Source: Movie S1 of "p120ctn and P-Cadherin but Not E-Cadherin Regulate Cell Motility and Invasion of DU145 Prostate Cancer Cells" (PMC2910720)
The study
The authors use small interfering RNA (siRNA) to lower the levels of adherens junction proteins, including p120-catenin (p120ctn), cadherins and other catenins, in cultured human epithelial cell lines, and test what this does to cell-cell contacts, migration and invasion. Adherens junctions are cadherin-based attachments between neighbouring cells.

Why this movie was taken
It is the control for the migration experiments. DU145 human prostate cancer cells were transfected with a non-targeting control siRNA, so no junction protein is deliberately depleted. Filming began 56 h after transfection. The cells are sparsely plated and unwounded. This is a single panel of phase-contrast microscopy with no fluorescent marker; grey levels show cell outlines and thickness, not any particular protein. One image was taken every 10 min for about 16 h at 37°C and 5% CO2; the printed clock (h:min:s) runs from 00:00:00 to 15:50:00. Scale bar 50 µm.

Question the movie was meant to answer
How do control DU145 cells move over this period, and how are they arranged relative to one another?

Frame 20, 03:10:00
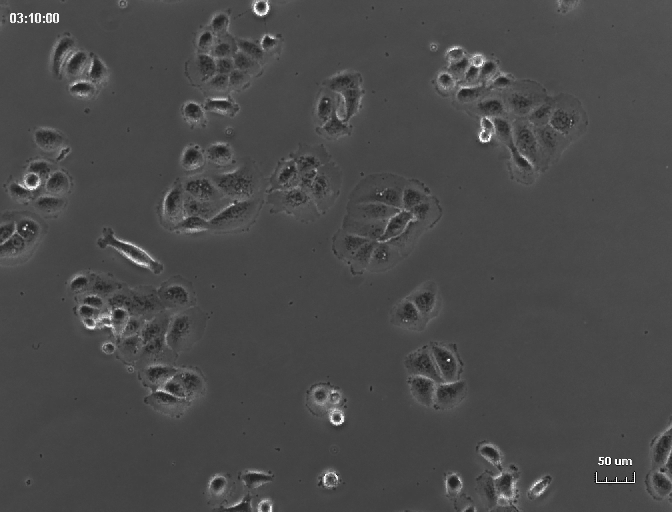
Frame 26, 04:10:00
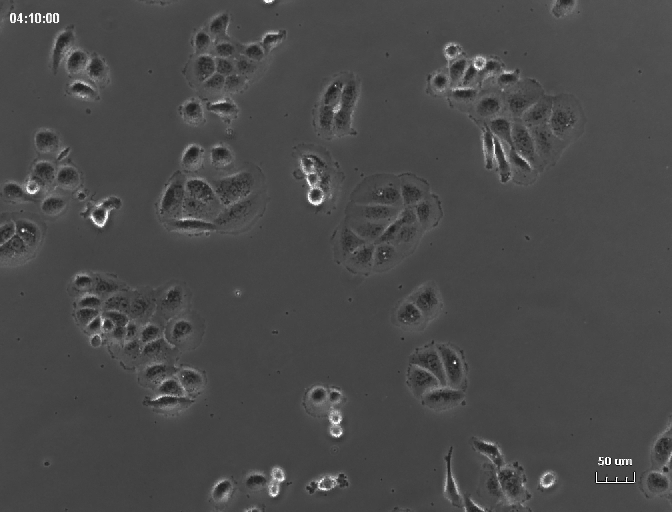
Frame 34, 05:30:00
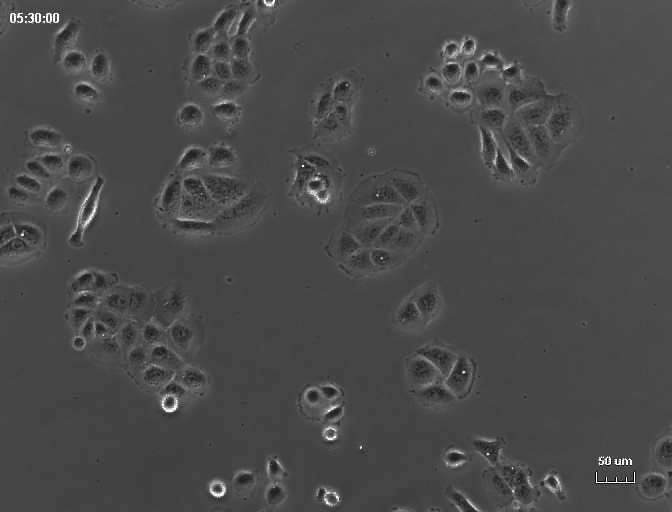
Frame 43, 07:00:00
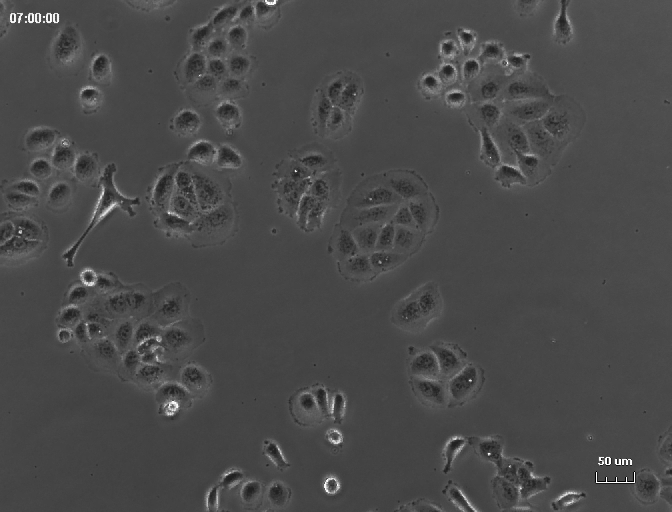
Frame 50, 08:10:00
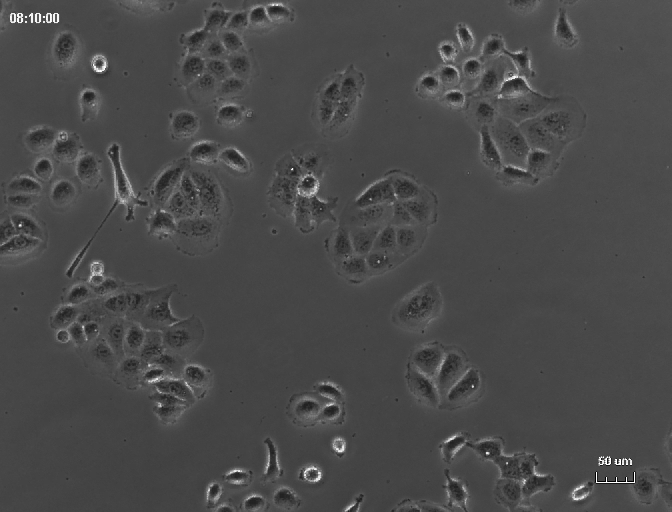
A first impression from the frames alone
Small islands seem to rotate as units, while the large central island does not. Seen: in the clump, the flattened cell along the bottom margin (about 04:00-06:40) appears later at the lower left (07:00-08:10), the left (about 09:00-09:50) and the upper left (from about 10:20). The left-margin cell moves to the top over the same hours. A cell at the lower right moves to the bottom, and the two satellite cells above shift toward the right. All of this is one turning direction, clockwise. In the four-cell group, a cell carrying a bright granule moves from near the centre-top to the right, then to the lower right, by about 11:40, also clockwise. By 12:10 its borders look like a pinwheel with a comma-shaped neighbour. Granules in the larger central island hold nearly the same relative positions. Established: coherent rotation is known for small epithelial groups, mostly on confining patterns or as 3D acini, and it generally needs cell-cell adhesion. Inference: free-edged, unconfined DU145 groups of few cells may persistently circulate, so the 'low displacement' of control islands hides tangential movement. The notes called this re-packing. Identities were followed on sampled frames, so cell exchange between positions is still possible.

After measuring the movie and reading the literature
Two four-cell cancer islands turn like wheels
In the untreated-control movie, two of three islands of four prostate cancer cells turned clockwise with their cells in fixed order, one for nearly a full circle in about 15 hours, while a larger island, a pair and a third four-cell island did not turn; similar turning is already known in small free groups of other cell lines.

What cannot be claimed comes first. No test of cause exists here: phase contrast shows no junction protein, and the knockdown movie has no comparable set of small islands. Small size alone fails as a rule: of six small groups, two turn as units, one partly, three not.

Control DU145 cells sit in islands. In the four-cell island below the centre, all four nuclei turned clockwise by 298-336 degrees over frames 1-89, without changing places. All four agreed in 14 of 14 hours, at about 22 degrees per hour. A bright granule gave 330 degrees. Turning begins at the first frame, and no division is seen before one cell rounds up at about frame 89. Each cell crawled 160-180 um but ended 14-40 um away, so net displacement does hide movement.

A second four-cell island, above, was not in the claim. Its four nuclei turned clockwise by 88-118 degrees in 2 h 40 min, and its granule by 244 degrees, before it stopped. A third four-cell island and a pair did not turn, though the former was followed for only 3.3 hours.

The large central island did not turn, and a synthetic 90-degree turn applied to it was recovered as 78. Drift is at most 0.5 pixel. The clump to the left is mixed: its margin circulates clockwise, but one inner cell goes backwards and others are squeezed out. It is not a unit.

I tested whether a round outline decides which islands turn. It does not: the upper island is less round while turning than after stopping. Three clockwise cases are too few to speak of handedness.

In the p120-catenin knockdown movie the one compact cluster swaps neighbours with little net turn, but shows a weak clockwise shear late on. Spots flagged in the MCF10A movies were passing cells. So absence elsewhere is not established.

The source paper gives speeds and pooled tracks and never mentions rotation; its fixed control islands include a four-cell one with P-cadherin at its junctions.

The behaviour is known. Free MDA-MB-231 quartets rotate, with frequent swaps, and unconfined T84 colonies turn when small. What is left as new is the cell line and one quartet's long fixed order.

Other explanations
(a) Random neighbour exchange: excluded for the two turning four-cell groups (fixed order, 4 of 4 cells same way), about 1%. For the clump it is part of the motion: one of six cells goes -52 deg and inner cells are squeezed, about 60%.
(b) Drift or medium flow: drift at most 0.5 px and neighbours are still; below 1%.
(c) Division or rearrangement as trigger: none seen in the first group before rounding at about frame 89, so not needed there; possible in the upper group, which turns after a rearrangement at frames 14-26; untested.
(d) Intrinsic clockwise bias: 2 of 2 unit-turning groups, 3 of 3 with the clump; two-sided chance 0.25 even for three; untestable, about 5%.
(e) Local substrate patch confining the group: cannot be seen in phase contrast; about 8%.

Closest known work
Nearest: PMC8491951 (opened): unconfined MDA-MB-231 doublets and quadruplets rotate; quadruplets keep cyclic order 'typically only for some short duration', period about 640 min, with frequent swaps. Same: four free cancer cells turning. Left as new: the DU145 line, and one island holding order for 14.7 h at about 16.5 h per turn. Opposite in one point: their doublets almost always rotate, our pair does not.
PMC9943890 (opened): freely expanding T84 colonies; small round clusters turn like discs, large irregular ones do not; both directions equally likely. Same: no confinement needed, larger island still. Differs: cell line, and axis ratio does not sort our groups.
PMC12714399 (opened): P-cadherin-depleted 3D MDCK cysts stay rotational; differs, 3D.
PMC4686989 and PMC10259515: abstracts only, not opened.
Searches with DU145 or prostate rotation terms gave no match.

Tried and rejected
Outline roundness as the deciding factor: measured and not supported. Dense flow under-reads the turn (163 against 316 deg by nuclei) and misses the upper group's net turn, so nuclei or granules were used for size. One central-island track was lost by about frame 50 and dropped. The full flow scan of all movies gave no output; a sparser scan (17 frame pairs) picks the four-cell group as the only spot at 1.0, with counter-turning spots beside it at -0.88 and -0.82 that I take as edge effects of the window. Two further S1 spots from the scan showed no turning as a unit by eye. The edge island at the left border is cut by the frame and was not scored. Handedness and 'small islands rotate' as a rule: rejected.

